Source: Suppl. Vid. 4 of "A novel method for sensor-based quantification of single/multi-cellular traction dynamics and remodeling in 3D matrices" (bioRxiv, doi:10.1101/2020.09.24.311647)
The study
The authors build a soft silicone (PDMS) sensor on which a droplet of cells in liquid rat-tail collagen I sets into a small 3D tissue bridging two grips. One grip is on a stiff spring, the other on a soft sensing spring; displacement of the soft spring, read from gauges placed away from the tissue, gives the force along the spring axis.

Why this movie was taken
It follows a tissue holding a small number of NIH/3T3 mouse fibroblasts, few enough to track individually. No drug treatment is described for this tissue. It is a single transmitted-light view (phase contrast in the paper), with no fluorescent marker. The label "Fixed grip" is at left and "sensing grip" at right, with the collagen tissue between them. Images were taken every 5 min; the printed clock runs from 02:00 to 26:15 hrs. Scale bar 50 µm.

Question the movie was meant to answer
What do several fibroblasts do over about a day inside a 3D collagen tissue, in shape, position and any effect on the tissue and grips?

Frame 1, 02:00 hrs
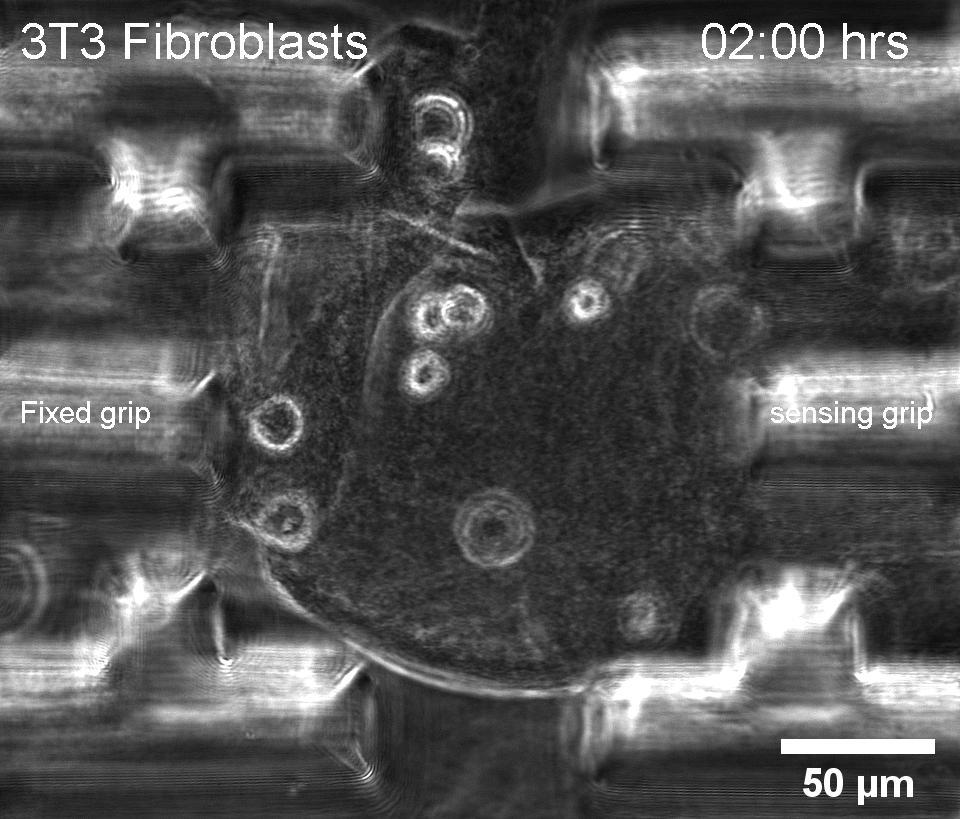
About ten NIH/3T3 fibroblasts sit inside a young collagen I gel that bridges the fixed grip and the sensing grip. In other collagen gels, fibroblasts bind fibrils through integrins such as α2β1, push out actin-rich protrusions, and pull the fibrils inward with myosin II. That traction lets them elongate and crawl, and it also gathers and aligns the matrix. Here the fixed grip's stiff spring should hardly yield, so enough net pull along the spring axis would draw the soft sensing grip toward it. The movie tests whether so few cells can do this, and how their shape and position change as they try.

At 02:00 the cells have barely engaged the matrix. Nearly all are round, about 15 µm across, with no clear long protrusions, as expected of cells recently suspended and embedded. They lie singly or in small groups, including a touching pair in the upper tissue and two cells near the fixed grip; blurred rings mark cells at other depths. The collagen between them is finely grained, without obvious tracts linking cells. The tissue's smooth, bowed lower edge probably records the shape of the liquid droplet as it set, so it is not yet evidence of contraction. Some folds already cross the upper tissue, before any visible spreading.

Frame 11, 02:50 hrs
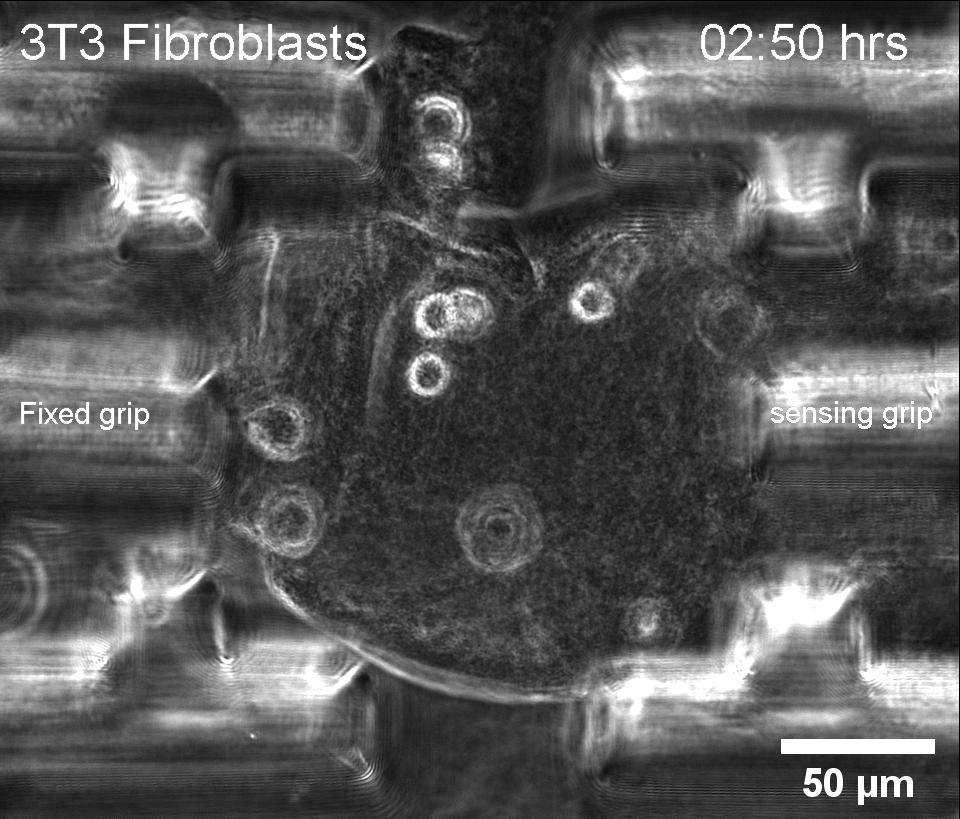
The fibroblasts are still in the lag before spreading: after 50 minutes nearly all remain round, keep their neighbours, and show no long protrusions. In other 3D collagen gels, cells at this stage form integrin contacts and test nearby fibrils with short actin protrusions before they polarize. The upper cell beside the fixed grip may be starting this, as its outline gradually develops a small point toward the grip. The cell below it keeps a faint tapered wisp on the same side, already present at 02:00, which could be a protrusion or just matrix anchored at the grip. Much of the broadening and sharpening of cell outlines is probably a change in focus, so it does not show spreading.

One fold near the upper cells becomes more rounded, perhaps because the gel is relaxing or being tugged locally, though focus could contribute. The lower tissue edge keeps its bow and the sensing grip shows no clear inward displacement, so any traction is too weak or too local to see here.

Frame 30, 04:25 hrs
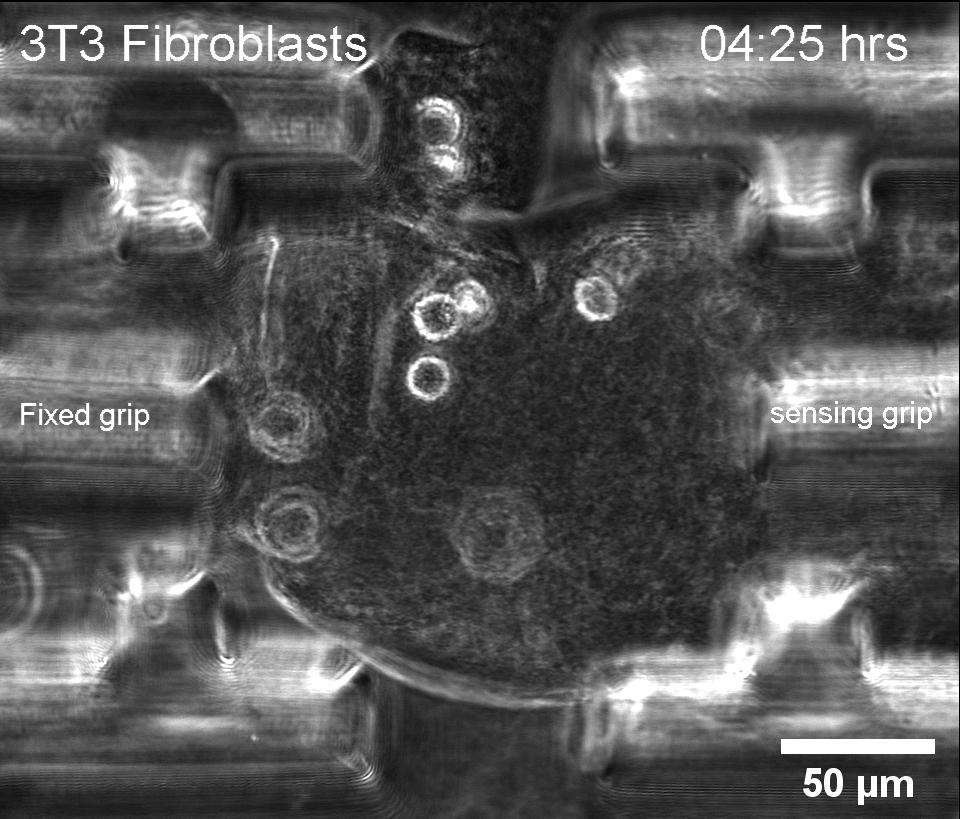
Nearly all the fibroblasts are still in the lag before spreading, now more than four hours into the recording. They keep a round body, with no long protrusion reaching into the collagen, so they have probably not yet built the stable adhesions and polarized actin needed to elongate. The single cell in the upper tissue on the sensing-grip side becomes slightly oval late in the interval, and the upper touching pair shifts a little relative to each other. Both could be early cortical activity, but tilt or focus could produce the same look.

The small cell near the lower sensing grip is the exception. It moves roughly 10 µm to the lower arm of the sensing grip, mostly between 03:20 and 03:50, and stays on the arm's edge as a small bright knob until 04:25. It may have settled there passively or begun to attach to the collagen-coated edge.

The point on the upper cell beside the fixed grip has not grown, so my earlier suggestion of spreading there is weakened. The rounded fold loses its upper bend, but its straight lower part remains as a line of about 40 µm beside the central pair. The sensing grip shows no clear inward movement.

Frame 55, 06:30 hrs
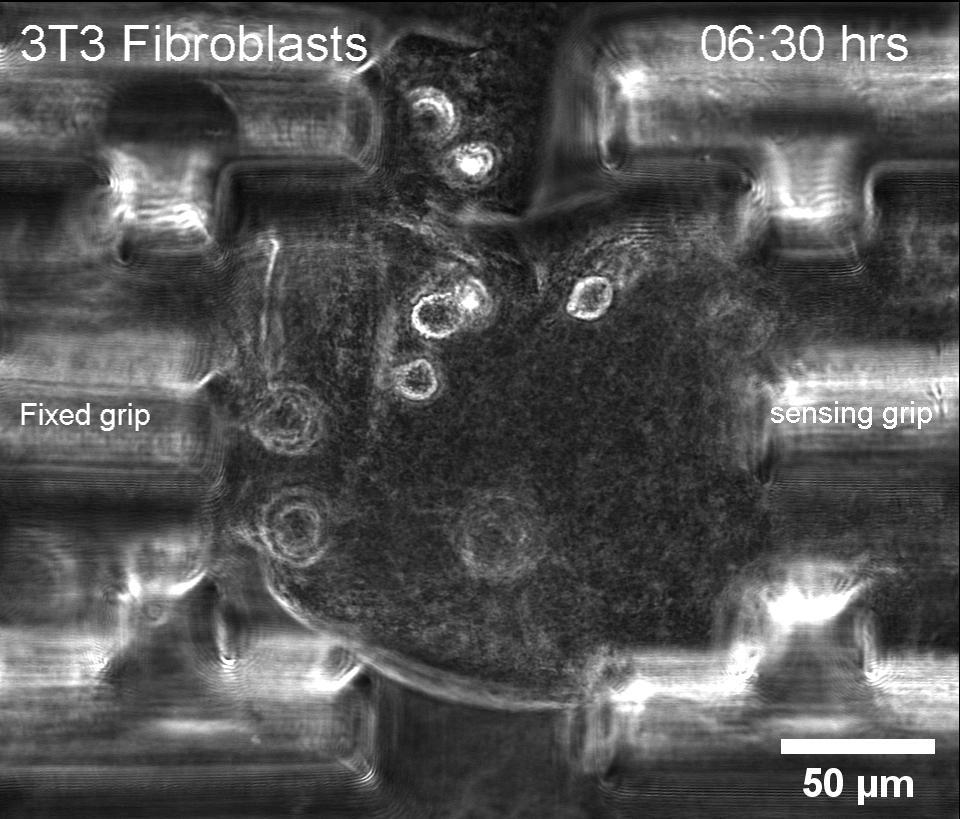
The lag is ending, as several fibroblasts begin to change shape and test the collagen, though none has yet polarized for good. The single cell on the sensing-grip side shows this best: it pushes out a small knob on its fixed-grip side at 04:50–05:05, a point on the opposite side by 05:50, rounds up, then becomes angular by 06:30. Such short, shifting protrusions are probably actin-driven probes or blebs that fail to hold firm adhesions. The lone cell below the central pair develops a small bump toward the fixed grip from about 05:05, and its body shifts roughly 4 µm that way, perhaps pulling on an attachment there.

In the uppermost pair, the lower cell separates from its partner, moving about 10 µm toward the sensing-grip side, mostly between 05:30 and 05:50. It stretches, then becomes compact again, which suggests active movement, although loss of a contact or a fibril's recoil could contribute.

The first sustained travel is on the sensing grip itself: the small cell on its lower arm follows the edge about 20 µm to the arm's tip between 04:30 and 05:20, then sits there as a lobed body. It is probably crawling along a stiff edge.

The sensing grip shows no clear inward shift, so these efforts have not become visible tissue contraction.

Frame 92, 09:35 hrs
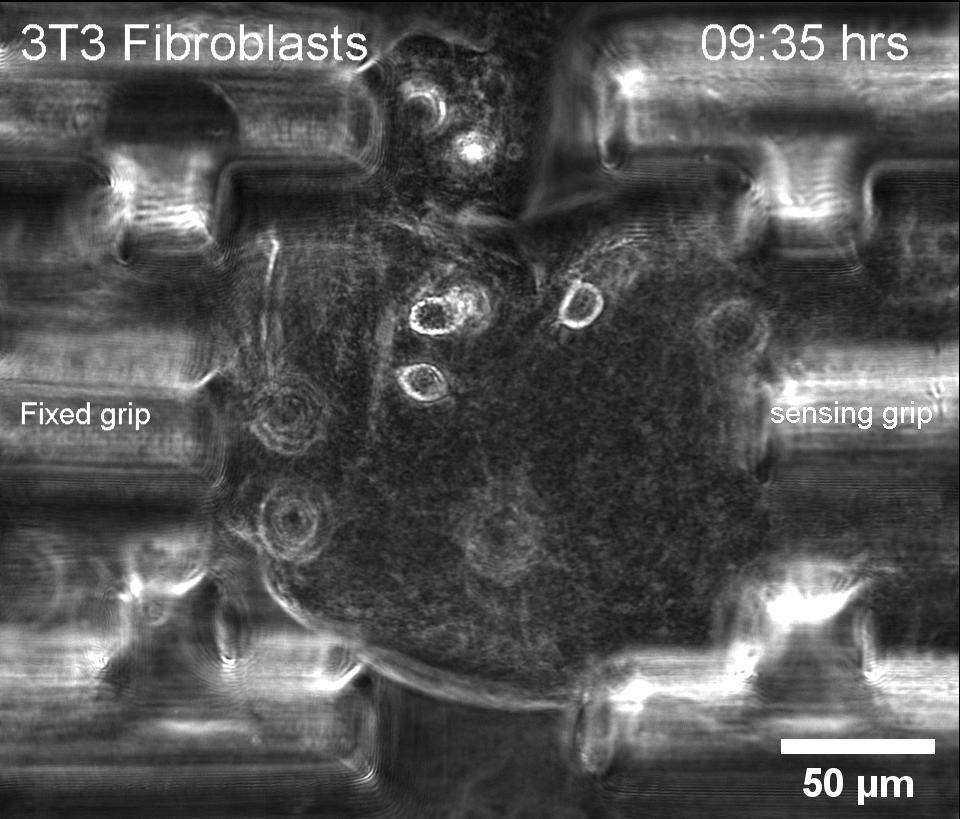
Several fibroblasts are now probing the collagen with longer protrusions, but most still pull them back, so they probably cannot yet keep the adhesions needed to stay elongated. One member of the central pair sends a process roughly 15 µm toward the sensing-grip side by 07:30, then loses it by 08:00. The single cell on that side stretches into a spindle with a faint process directed deeper into the tissue at 08:00–08:35, shortens by 09:05, and puts out fine spikes at the same end by 09:35. The lower cell of the uppermost pair also spreads near 08:35, then becomes compact.

The lone cell below the central pair is steadier. Its earlier bump was transient, since it is round at 07:00, but from 08:35 it keeps two pointed ends, perhaps an early bipolar axis held by opposed adhesions.

The cells beside the fixed grip remain round. The sensing grip shows no clear inward shift, as expected if these pulls are brief, local and differently directed.

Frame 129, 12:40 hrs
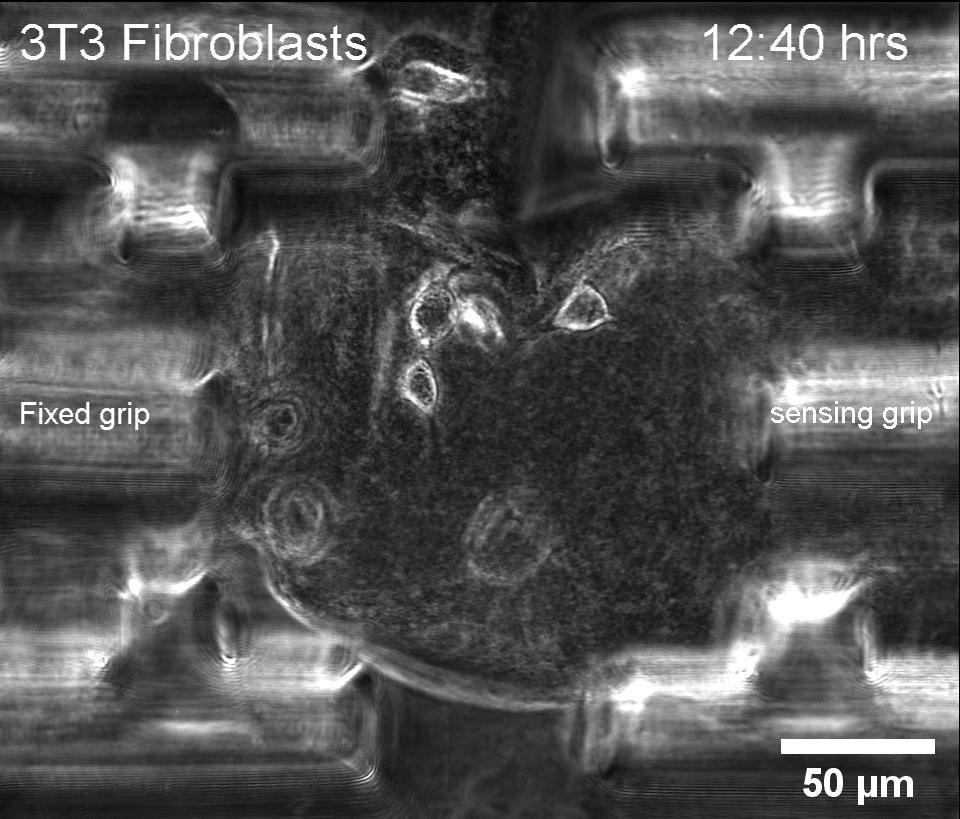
The fibroblasts are passing from brief probing to broader polarization, with the clearest change after 11:40. The lone cell below the central pair rounds up by 10:05, so the bipolar axis I suggested earlier did not last. By 12:10 it elongates again, roughly across the spring axis, and sends a thin process toward the lower tissue edge. The single cell on the sensing-grip side turns triangular and extends a process toward the fixed grip, probably anchored at several adhesions. Both central-pair cells also elongate, and one nearly touches the lone cell.

In the uppermost pair, the lower cell gives a clear cycle of reach and pull. It sends an arching process roughly 20 µm past its partner, sharply visible from 10:40, and its body is then drawn nearly 20 µm along it, mostly between 11:05 and 11:30. Together the pair forms an elongated mass. Adhesion at the process tip with myosin pulling the rear forward could explain this.

The upper cell beside the fixed grip gives a smaller ring, and the one near the sensing grip fades, suggesting depth changes. The sensing grip still shows no clear shift, perhaps because forces remain weak or poorly aligned.

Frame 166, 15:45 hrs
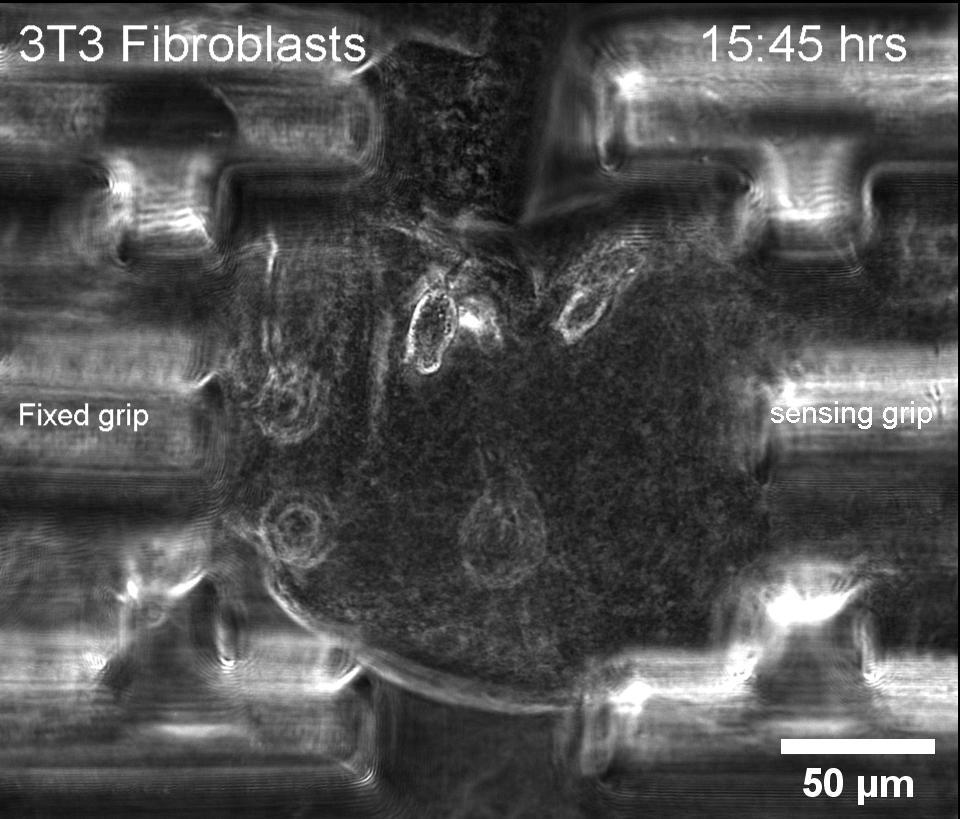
The fibroblasts still switch between elongating and rounding, so the broader polarization I described earlier was not yet stable. The lone cell below the central pair rounds by 12:50, losing its process, and is in contact with its neighbour by 13:50. That neighbour lengthens toward it by 14:45; a narrow waist separates them at 15:15, and by 15:45 a single outline, about 28 µm long, occupies their place. Close packing or overlap in depth is more likely than fusion, with adhesion or shared fibrils perhaps drawing them together.

The single cell on the sensing-grip side alternates between rounded and spindle forms, lying parallel to the nearby fold at 14:45 and 15:45, possibly by contact guidance. The upper cell beside the fixed grip becomes irregular, with streaks above it that may be protrusions or tensed fibrils, while the lower-central cell turns teardrop-shaped, perhaps starting to spread out of focus. In the uppermost pair only one rounded body is visible by 13:20; it moves up out of view by 14:35, and a cell edge shows there again briefly near 15:05.

The sensing grip shows no clear shift, consistent with intermittent, mostly off-axis pulling.

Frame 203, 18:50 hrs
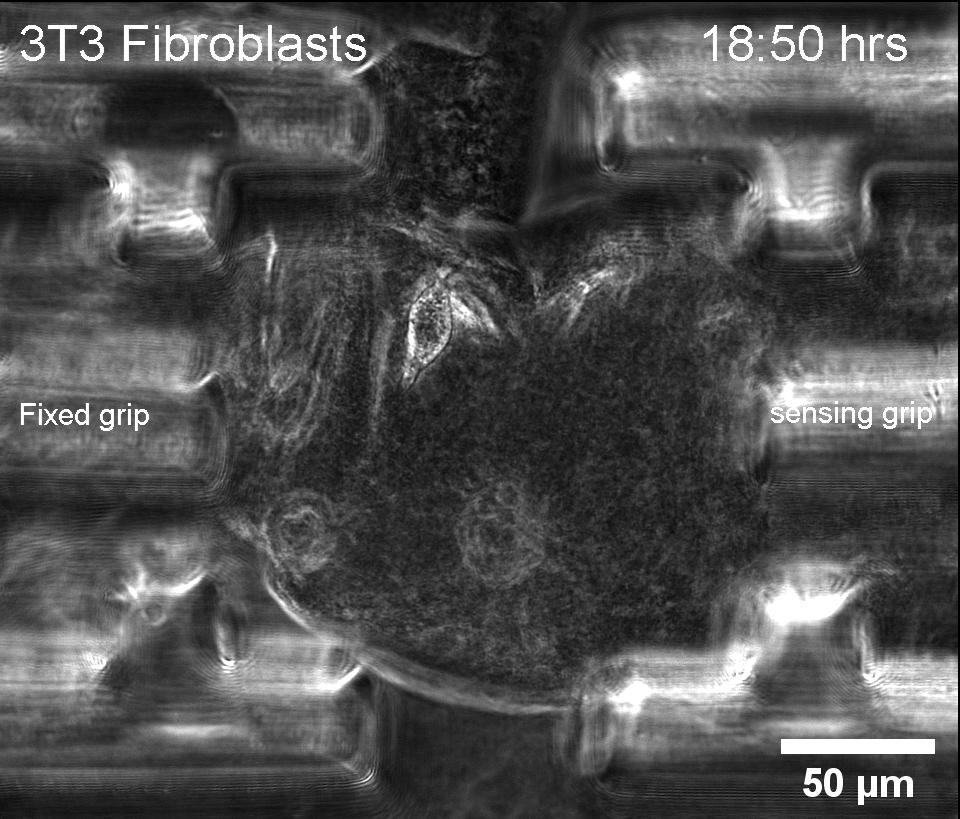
The fibroblasts are still cycling between extension and retraction, and the cell in the merged central outline shows this most clearly. By 16:45 it sends a narrow, knob-tipped process toward the tissue interior. It loses this by 17:20, then builds a tapered tail that persists from 17:50 to 18:50, when the cell is roughly 37 µm long. Its bright partner presses close, then fans out toward the sensing-grip side. The tail's hour-long persistence suggests firmer adhesion than before.

The single cell on the sensing-grip side stays elongated until 17:20, then shortens and rounds against the fold by 18:20. By 18:50 only streaks along the fold remain, so it has probably flattened along it or left focus. The upper cell beside the fixed grip spreads into long streaks across the spring axis, supporting my earlier guess of protrusions or tensed fibrils. The lower-central cell loses its teardrop by 16:15, so that was not lasting spreading.

The sensing grip now creeps inward by about 0.4 µm relative to the fixed grip, dipping furthest near 18:15 as the fold cell shortens. That is the direction a weak net pull would give, but so small a shift could also be drift of the soft spring.

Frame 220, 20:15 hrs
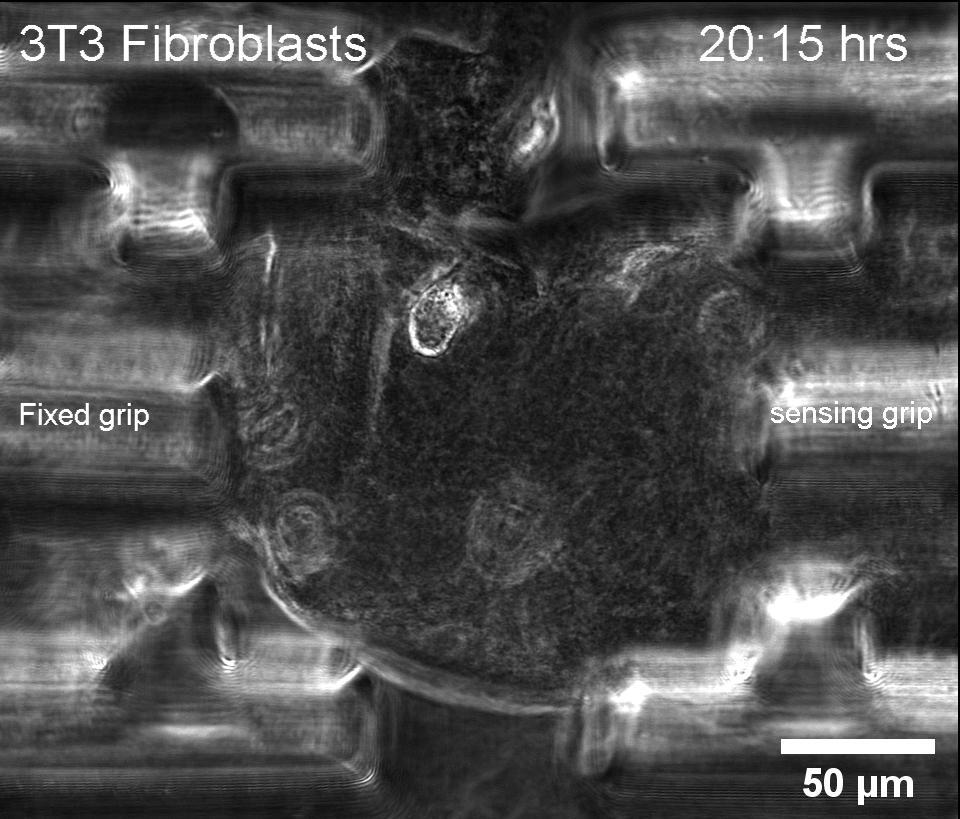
The fibroblasts remain in the cycle of extension and retraction. The central cell extends its tail into a thin forked tip at 19:05, blunts it by 19:30, and sends out fine spikes again at 19:45. It then draws in to a compact oval about 23 µm long by 20:15, with its partner folded against it. The tail's adhesions were therefore not durable, and myosin-driven retraction probably followed their release.

The upper cell beside the fixed grip gathers into a ring by 19:20 and elongates obliquely by 20:00. Most streaks vanish as it rounds, so they were probably its own protrusions rather than lastingly aligned fibrils.

A cell enters the upper tissue at 19:20, perhaps one of the departed pair. It travels nearly 30 µm toward the tissue body, lengthening by 19:45, rounding after a quick advance by 20:00, then lengthening again, as in stepwise crawling. The streaks on the fold shift about 15 µm toward the sensing grip, perhaps the flattened cell migrating along it. The sensing grip shows no clear shift.

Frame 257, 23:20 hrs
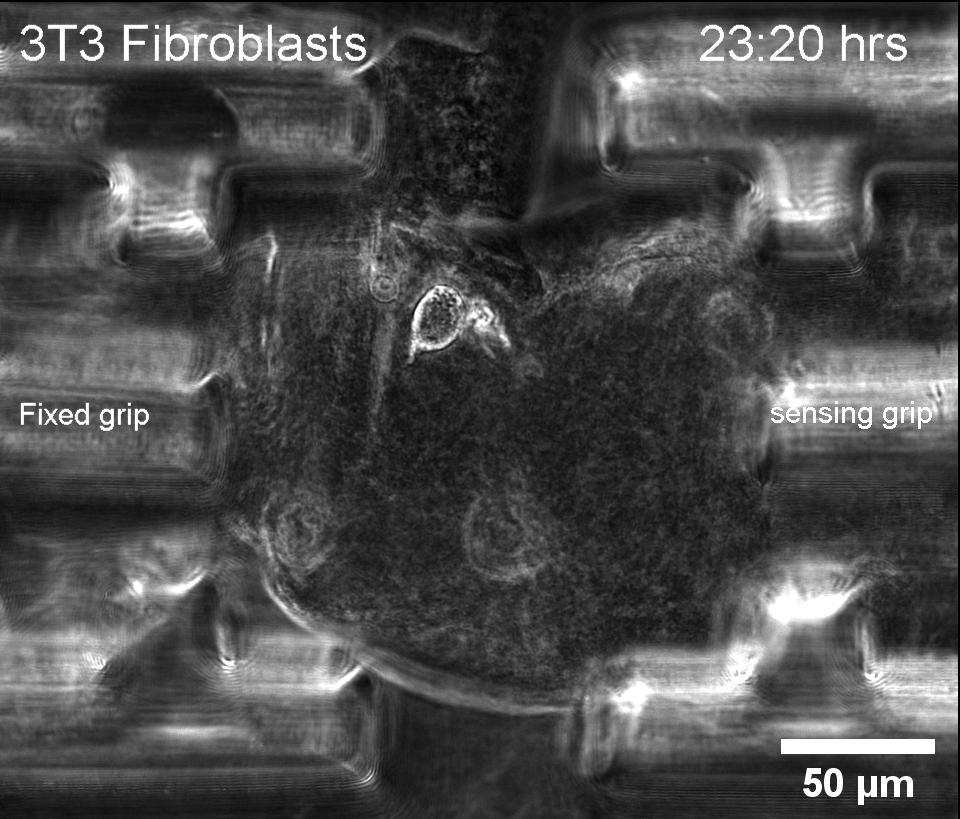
Two fibroblasts now make much larger moves. The travelling cell stretches to nearly 40 µm by 20:45, then between 21:15 and 21:50 covers about 25 µm and rounds up above the central pair, as if a front adhesion held while myosin pulled in a released rear. It backs off roughly 10 µm by 22:20 and returns blurred. From 22:50 it bends past the central cell as thin curved wisps, re-forming by 23:20 about 30 µm away on that cell's fixed-grip side, as a small ring with streaks above. It probably squeezed past at another depth.

The fold cell gathers into a bright patch by 20:40, thins into a spindle by 21:40, and at 22:30–22:45 spans about 55 µm from the notch in the upper edge toward the sensing grip, nearly along the spring axis. The sensing grip, having eased outward about 1 µm by 21:10, is drawn in about 1.1 µm by 22:30, while the folds near the cell's other end shift a few tenths of a micrometre the opposite way. When the notch end lets go at 22:50, about half the grip's shift is recovered. This is the best sign of traction so far, though spring drift or deeper cells may contribute.

The central cell stays compact, while its partner unfolds into a wedge.

